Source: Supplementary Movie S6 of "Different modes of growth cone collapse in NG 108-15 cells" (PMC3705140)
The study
The authors film living NG108-15 neuroblastoma hybrid cells by confocal laser scanning microscopy to study the behaviour of growth cones, the motile structures at the tips of neurites, and of their actin and microtubules.

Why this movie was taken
It is an example of how growth cone position was measured. Cells were co-transfected with mCherry-LifeAct (filamentous actin) and EMTB-3XGFP (microtubules). One grayscale channel is shown, taken to be the actin channel; no microtubule channel is visible. No drug treatment is stated. The red overlay is the trace of the intensity-weighted centre of mass of the tracked growth cone, starting as one point in the first frame; it lies on the upper left growth cone. Changes in shape or in the distribution of fluorescence can also shift this point. Single panel, 50 frames, printed clock 00:00:00 to 00:16:27 (read as h:min:s), about 20 s per frame if evenly spaced. Scale bar 10 µm.

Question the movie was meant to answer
Does the position of the tracked growth cone change over time, and what happens to its shape and actin structures meanwhile?

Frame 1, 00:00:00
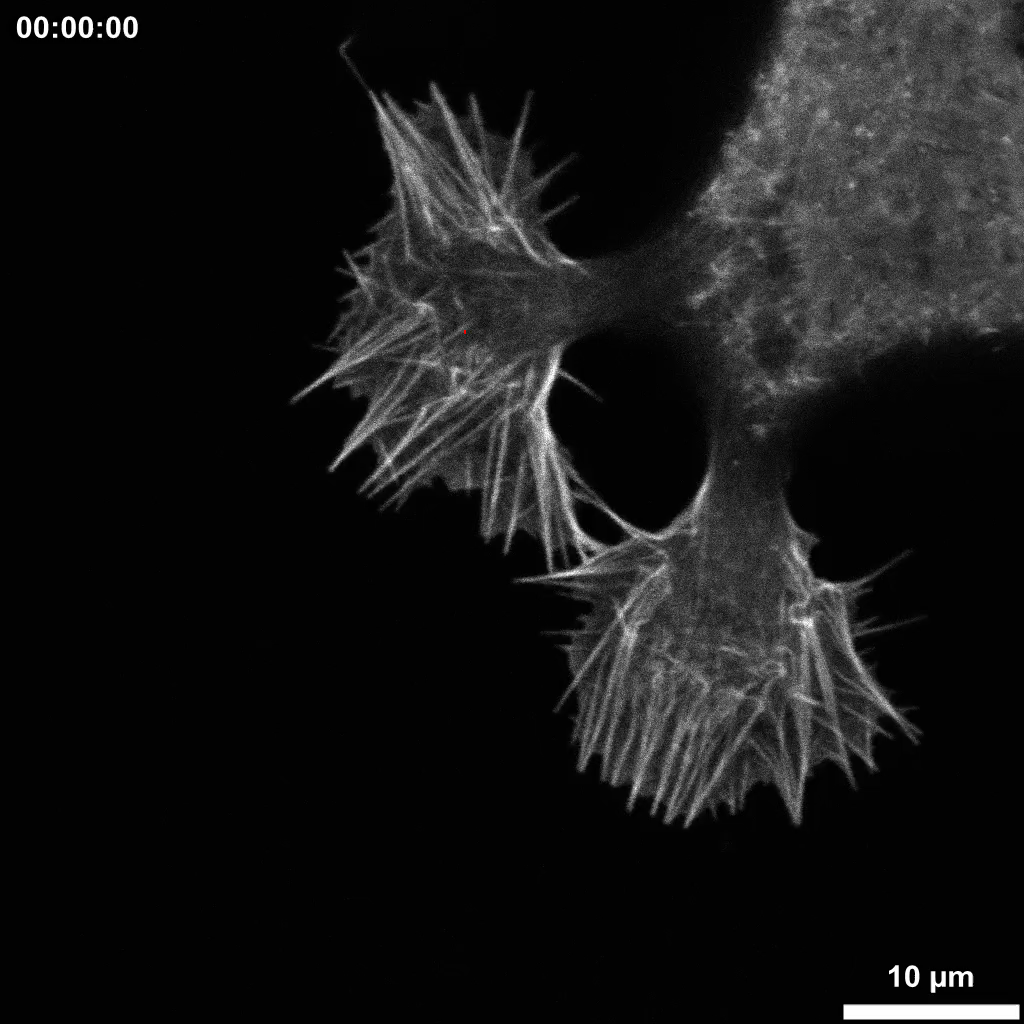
This NG108-15 cell has put out two broad growth cones on short, thick neurites from one cell body, and LifeAct reports the filamentous actin in all of them. In growth cones generally, actin polymerises at the leading edge while myosin II and membrane tension drive the network rearward. Filopodial bundles and the lamellar veil between them advance only when assembly outpaces this flow, which adhesions can restrain. Microtubules fill the central domain but are not shown here. The experiment asks whether the balance moves the whole tracked cone, using its actin-weighted centre of mass, which reshaping alone can also shift.

At the start, the tracked cone is spread and well supplied with actin, some 27 µm across its fan. Straight bundles several micrometres long run from deep in the lamella to its edge, many poking out as filopodia, with thin veil between them. They are densest on its two flanks, while the central domain and neurite are dim, as expected where microtubules and organelles predominate. The centre of mass lies near the central domain's margin. On the flank facing its sister, thick bundles curve inward and meet the other cone's edge, so the two probably touch and may pull on each other. One frame cannot reveal flow or direction of travel.

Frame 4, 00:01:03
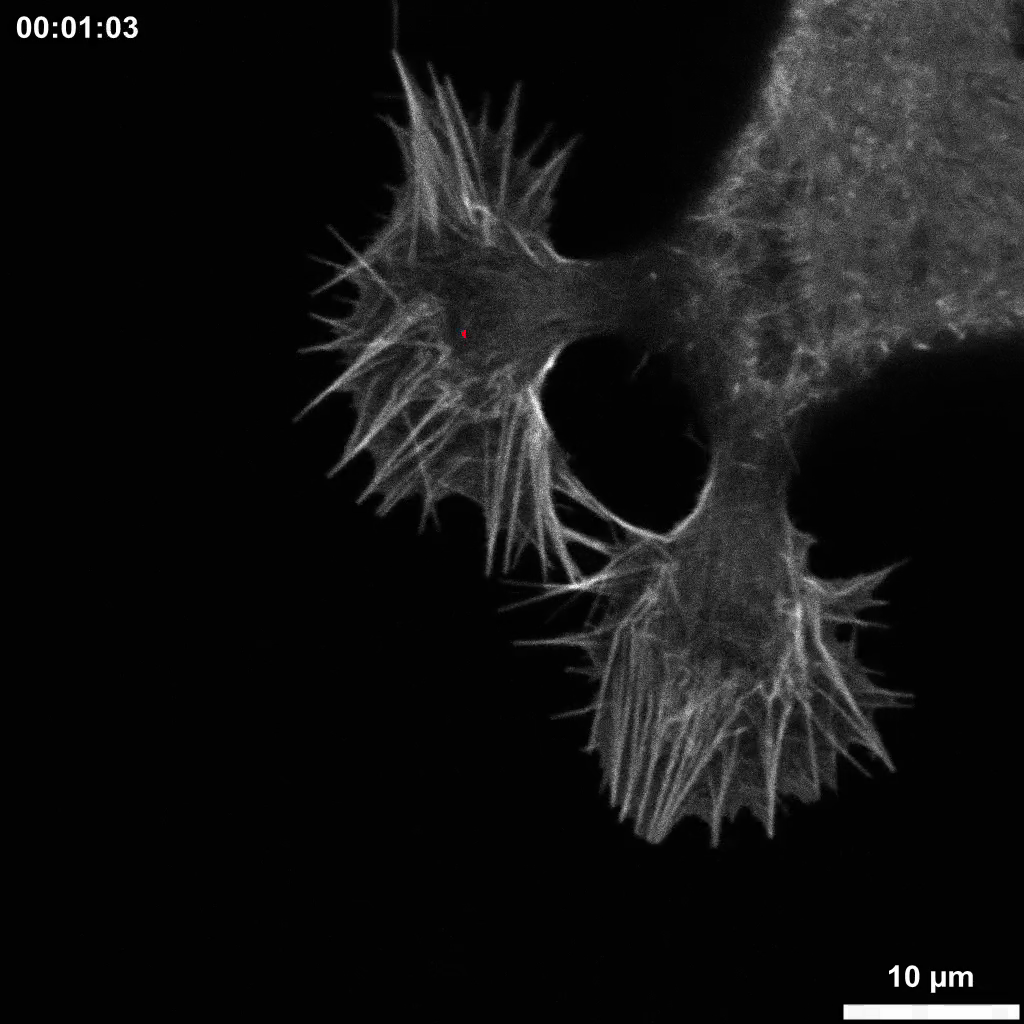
Both flanks of the tracked cone are pushing outward while its middle holds station, so the cone is spreading rather than travelling. Over 63 s, bundle tips on the flank facing away from the sister cone advance about 2 µm, those on the opposite flank by a similar amount, and fresh filopodia poke from the distal edge. Assembly at those tips is probably outrunning rearward flow, though bundles sliding or pivoting sideways could contribute. Because the flanks extend in opposite directions, their effects largely cancel: the centre of mass shifts only about 0.2 µm, which reshaping alone could explain.

The sister cone's front also gains about 1 µm, and its bundles on the side near the tracked cone lean together. Its central domain loses some tangled actin, perhaps through disassembly as microtubules press forward, which is not visible here. The strands linking the two cones persist and form a smoother arc, suggesting a link under tension.

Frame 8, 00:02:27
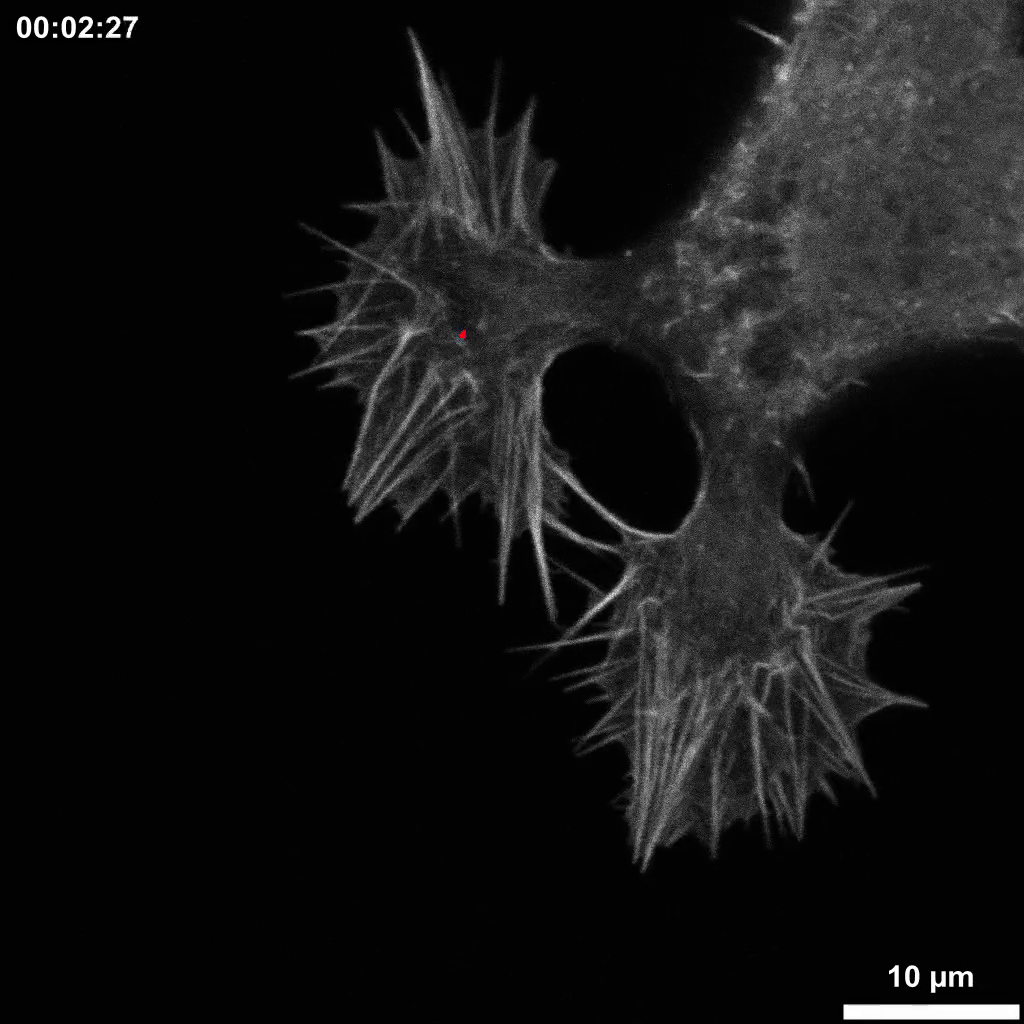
The tracked cone is reorganising its actin frame by swinging bundles sideways and gathering them, without travelling. On the flank toward its sister, a distal bundle pivots steadily about its inner end, its tip sweeping roughly 4-5 µm toward that side in 84 s until it converges with its neighbours. This strengthens the earlier suggestion that pivoting contributes to edge change. Loosely anchored tips probably let flow or myosin pulling swing the bundles, while cross-linkers may zip them together.

Nearest the sister, several bundles resolve into fewer dominant ones whose tips reach about 2 µm farther, suggesting continued net assembly. On the opposite flank, bundles swing upright into a tighter sheaf, and a hooked, perhaps buckled, root disappears by 00:01:45. Yet the centre of mass moves only about 0.1 µm, so these changes largely balance.

The sister's front gains about 1.5 µm. Some crossing filopodia have separated, but two linking strands persist, one now straighter, consistent with tension.

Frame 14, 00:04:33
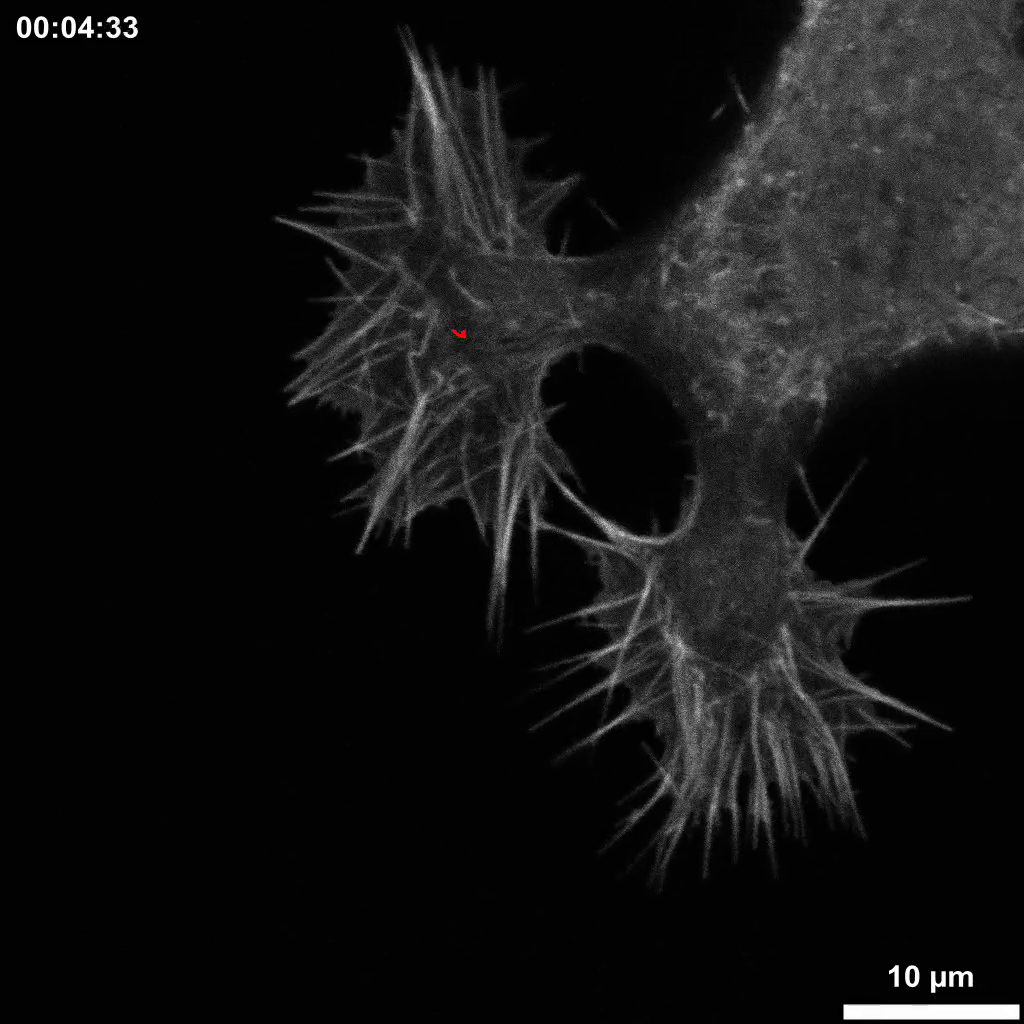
The tracked cone is now weighted slightly more toward its distal side, but it is still remodelling more than travelling. Its centre of mass moves about 0.5 µm away from the neurite over 126 s, the largest step so far. Yet the outermost distal tips gain little, while straight bundles, some about 8 µm long, fill the distal lamella. New assembly or recruitment of actin there could therefore explain much of the shift. Facing the sister, the two dominant bundles close up from about 3 µm apart at their tips into one sheaf, which reaches about 1.5 µm farther; cross-linkers probably zip them together.

The sister cone changes more. The tangled roots around its central domain clear, leaving a smoother margin, while its converging front bundles splay and its lateral filopodia lengthen by about 2-3 µm. Severing or myosin-driven compaction may recycle the roots as tips keep assembling. The linking strands persist and draw together near the sister, so the two cones remain coupled.

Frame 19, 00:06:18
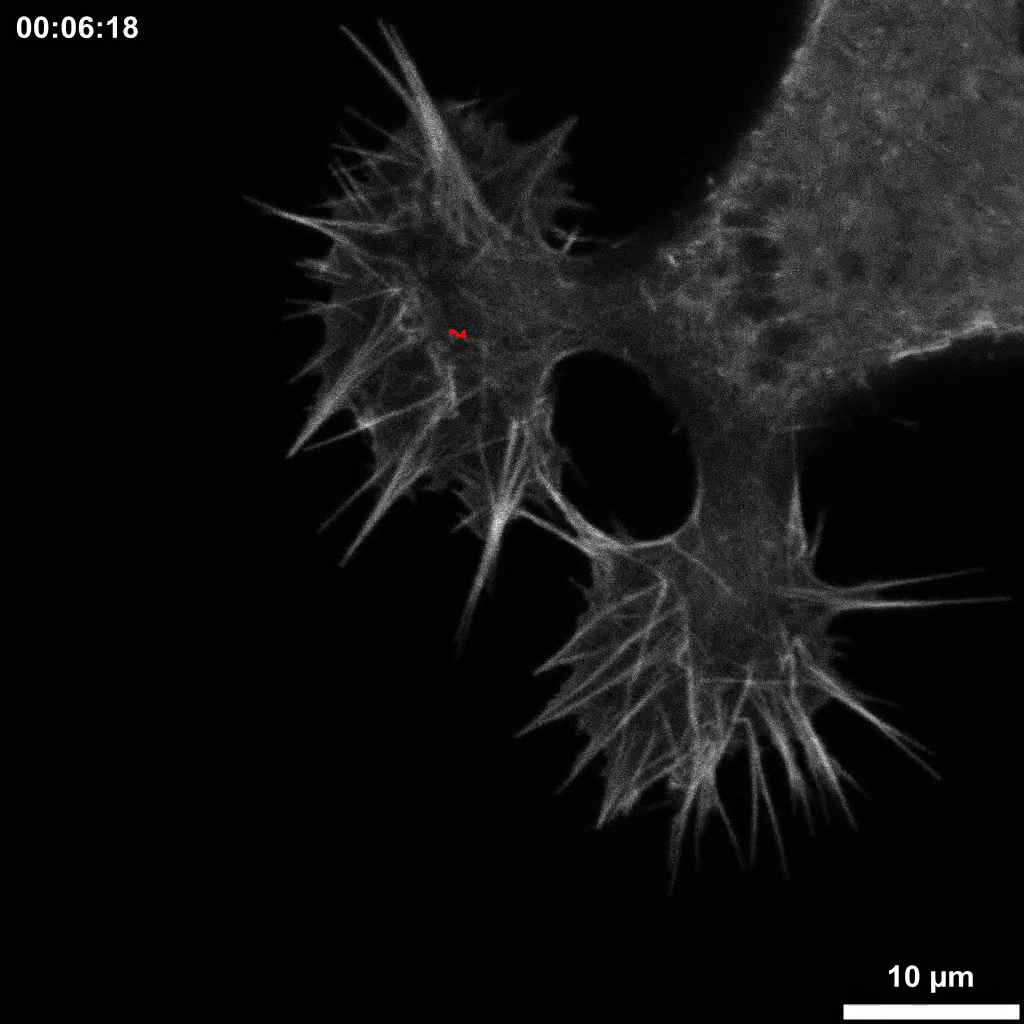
The tracked cone is consolidating its actin into fewer, thicker sheaves while staying in place. Over 105 s, parallel bundles on the flank away from the sister lean together and merge along their shafts into one sheaf with forked tips and roots still fanned out, leaving thin, bundle-poor lamella beside it. Distal bundles swing about 3 µm toward the sister and converge at their tips; the sister-facing sheaf swings the opposite way by about 2 µm. Flow or myosin pulling, followed by cross-linking, probably drives this gathering. The centre of mass moves only about 0.2 µm, so the earlier distal shift did not develop into sustained advance.

The sister gains veil in one place and loses it in another. From about 00:05:15, veil fills between filopodia on its side toward the tracked cone, advancing some 2-3 µm while the filopodial tips change less; branched actin assembly, probably Arp2/3-driven, would explain this. Meanwhile, veil clears from between two groups of front bundles, opening a gap about 2 µm wide although the bundle tips hold their position. The linking strands zip farther together, and a straight bundle about 5 µm long now runs from them across the sister's central domain, perhaps a root drawn inward.

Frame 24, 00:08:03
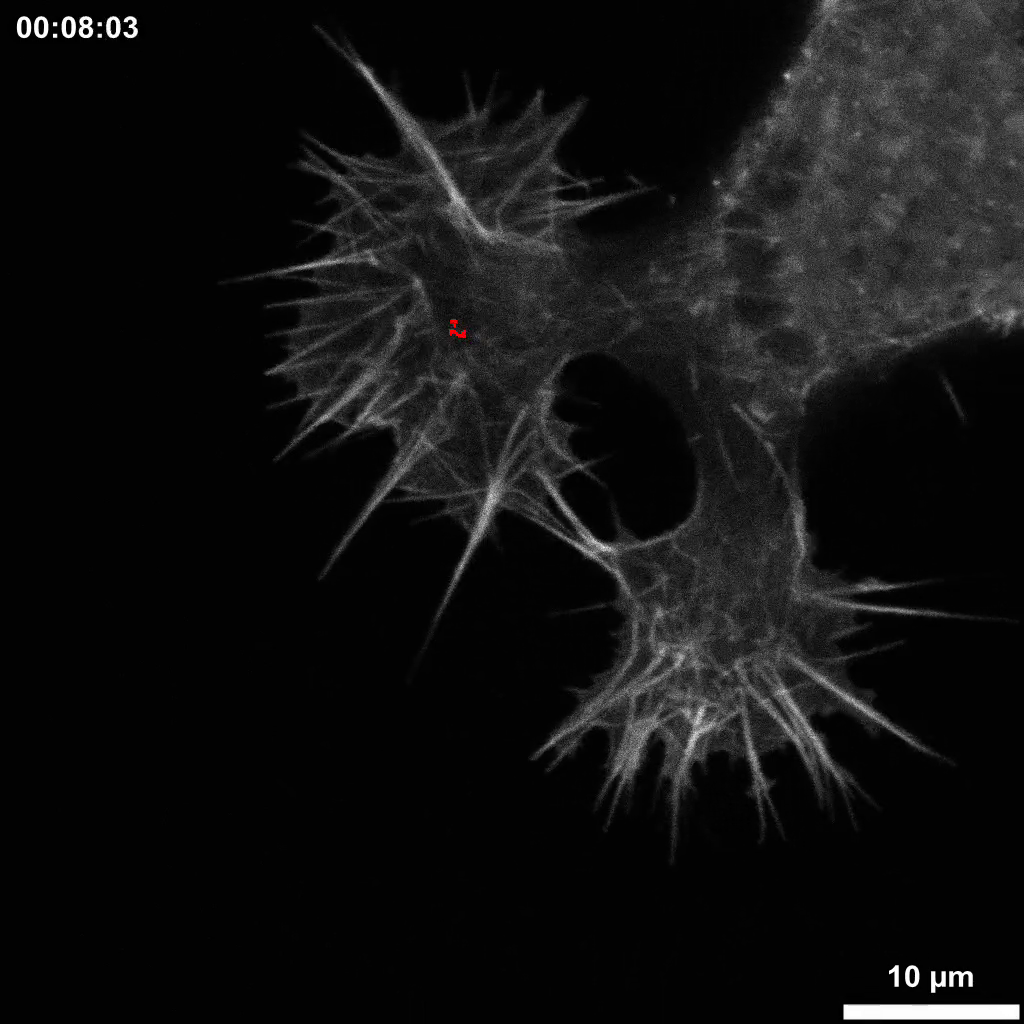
The two cones now diverge: the tracked cone spreads while its sister gives back the veil it had just gained. In the tracked cone, the forked sheaf on the flank away from the sister zips into one thick bundle with a sharply bent root, probably from cross-linking under inward pulling. The bundle-poor lamella beside it refills with radial filopodia, so that thinning was temporary. Distally, veil advances 1-2 µm among more evenly spaced bundles, while one long filopodium pivots steadily, its tip sweeping about 5 µm. The centre-of-mass trace extends only about 0.6 µm, mainly toward the flank away from the sister, so redistribution of actin remains a sufficient explanation.

In the sister, lateral bundles fold together, mostly by 00:07:21, and the edge between them withdraws about 4 µm into a smooth concave arc continuous with the linking strands. Contraction with loss of adhesion is plausible. Bundle roots now lie several micrometres farther forward, leaving a larger bundle-poor centre, probably through rear disassembly; the straight bundle there has gone. The link persists.

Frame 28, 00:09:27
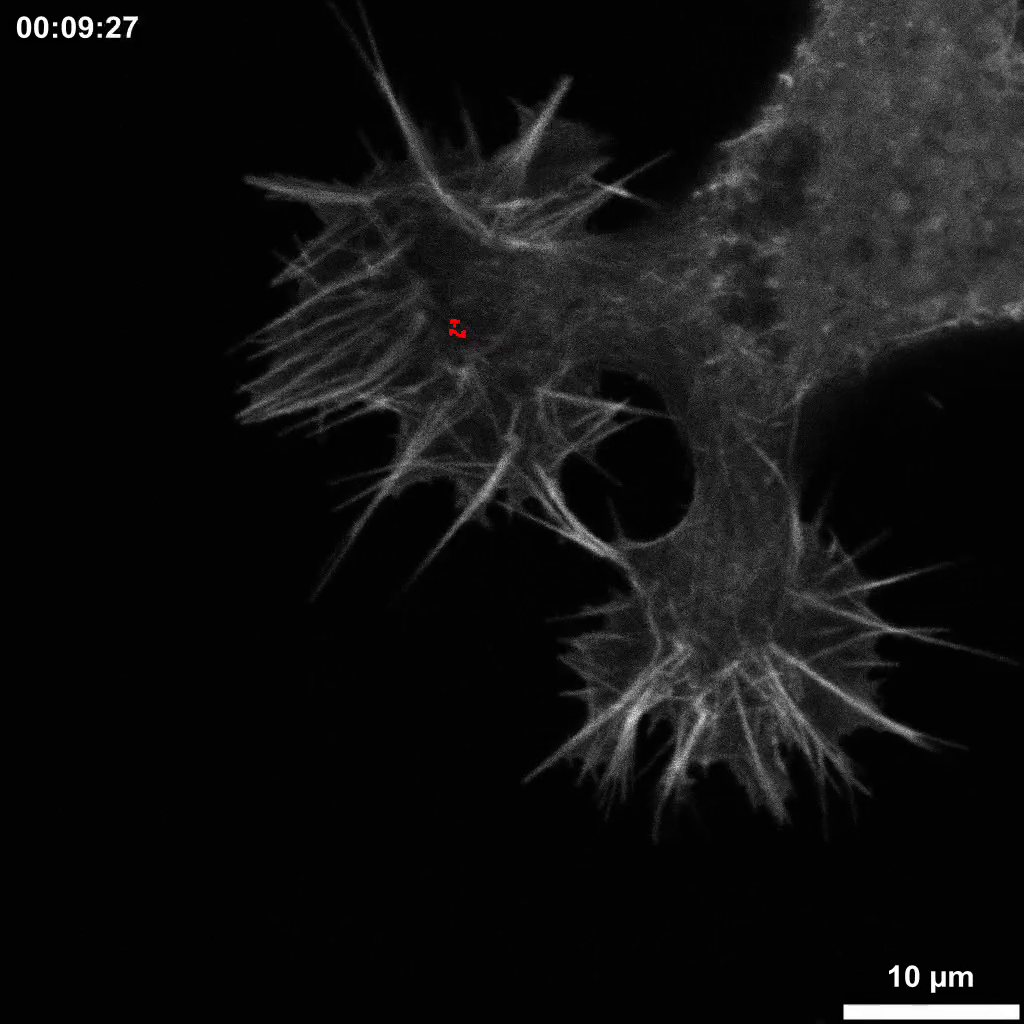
The tracked cone is now extending its distal actin while pulling in elsewhere, so its outline changes but it does not travel. Over 84 s, distal bundles swing into a near-parallel array and their tips advance about 2 µm. Beside them, separate filopodia gather into one thick sheaf reaching about 3 µm farther, so tip assembly and sideways zipping probably act together. Spikes also grow some 4 µm into the gap between the cones. By contrast, the longest sister-facing bundle loses over 4 µm at its tip, probably because assembly there slowed below rearward flow. The bent sheaf on the far flank thins and forks more deeply, so its bundling was partly reversible. The centre of mass shifts about 0.4 µm toward the neurite, opposite to the distal protrusion, probably because actin is being added beside the neurite faster than at the front.

The sister regrows veil among fresh filopodia on both flanks, by about 2-3 µm, although its front tips gain little. Its recent withdrawal was therefore a transient cycle, not collapse. The link persists.

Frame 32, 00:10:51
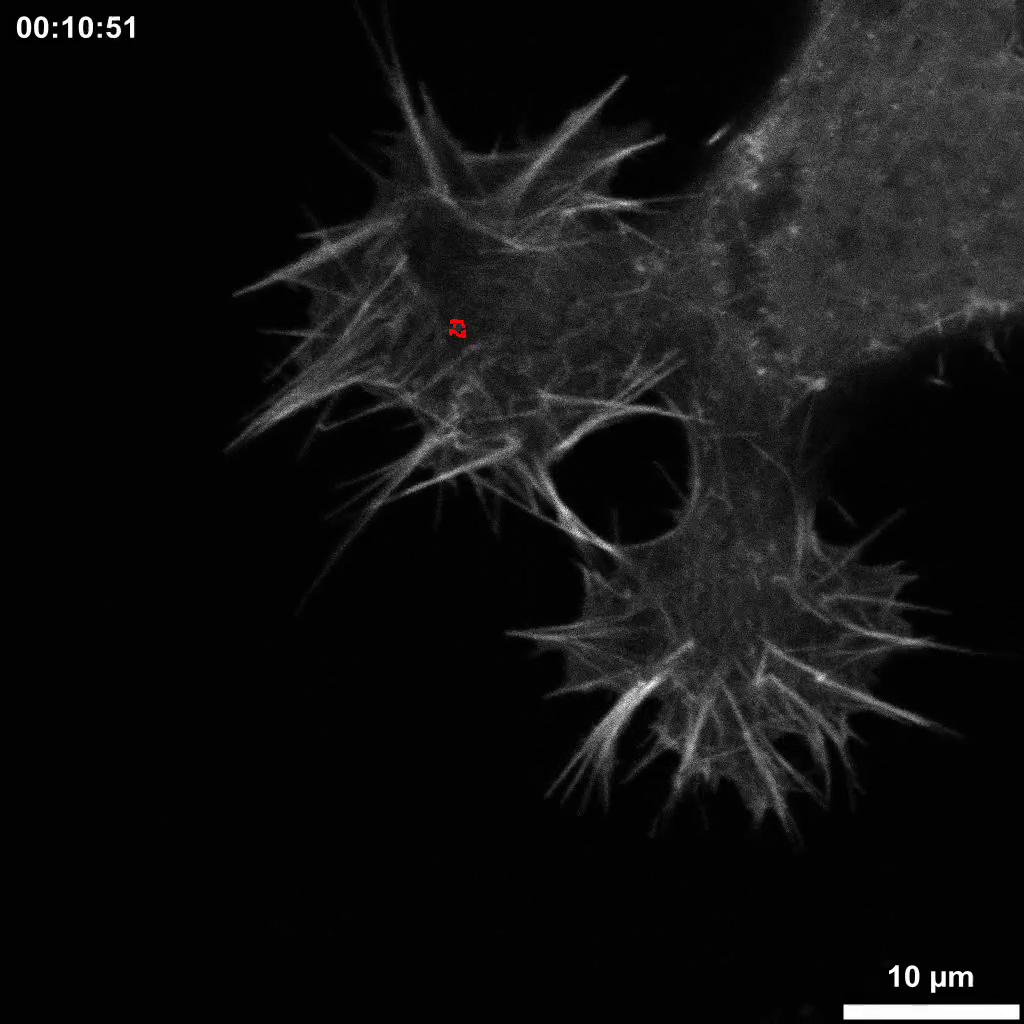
The tracked cone is folding its parallel distal bundles together while filling space beside the neurite, so it reshapes again without travelling. Over 84 s the distal array converges on one pointed tip, which advances only about 1-2 µm, and the thick sheaf next to it pivots steadily, its tip sweeping about 6 µm in the direction of the sister. Sister-facing bundles swing the opposite way around a sharply bent root, and the veil between the two groups thins and withdraws. Cross-linking under uneven inward pulling would explain this gathering, though flow is not measured.

In the fork between the neurites, lamella fills in by about 2 µm behind a smooth arc, as spikes extend over the sister's neurite. On the far flank, bundles splay toward the cell body as veil advances 2-3 µm. The centre-of-mass trace curls back on itself and still spans only about 1 µm, suggesting wandering rather than directed movement.

The sister's lateral filopodia and veil gain about 2 µm, while its front barely advances. The link persists.

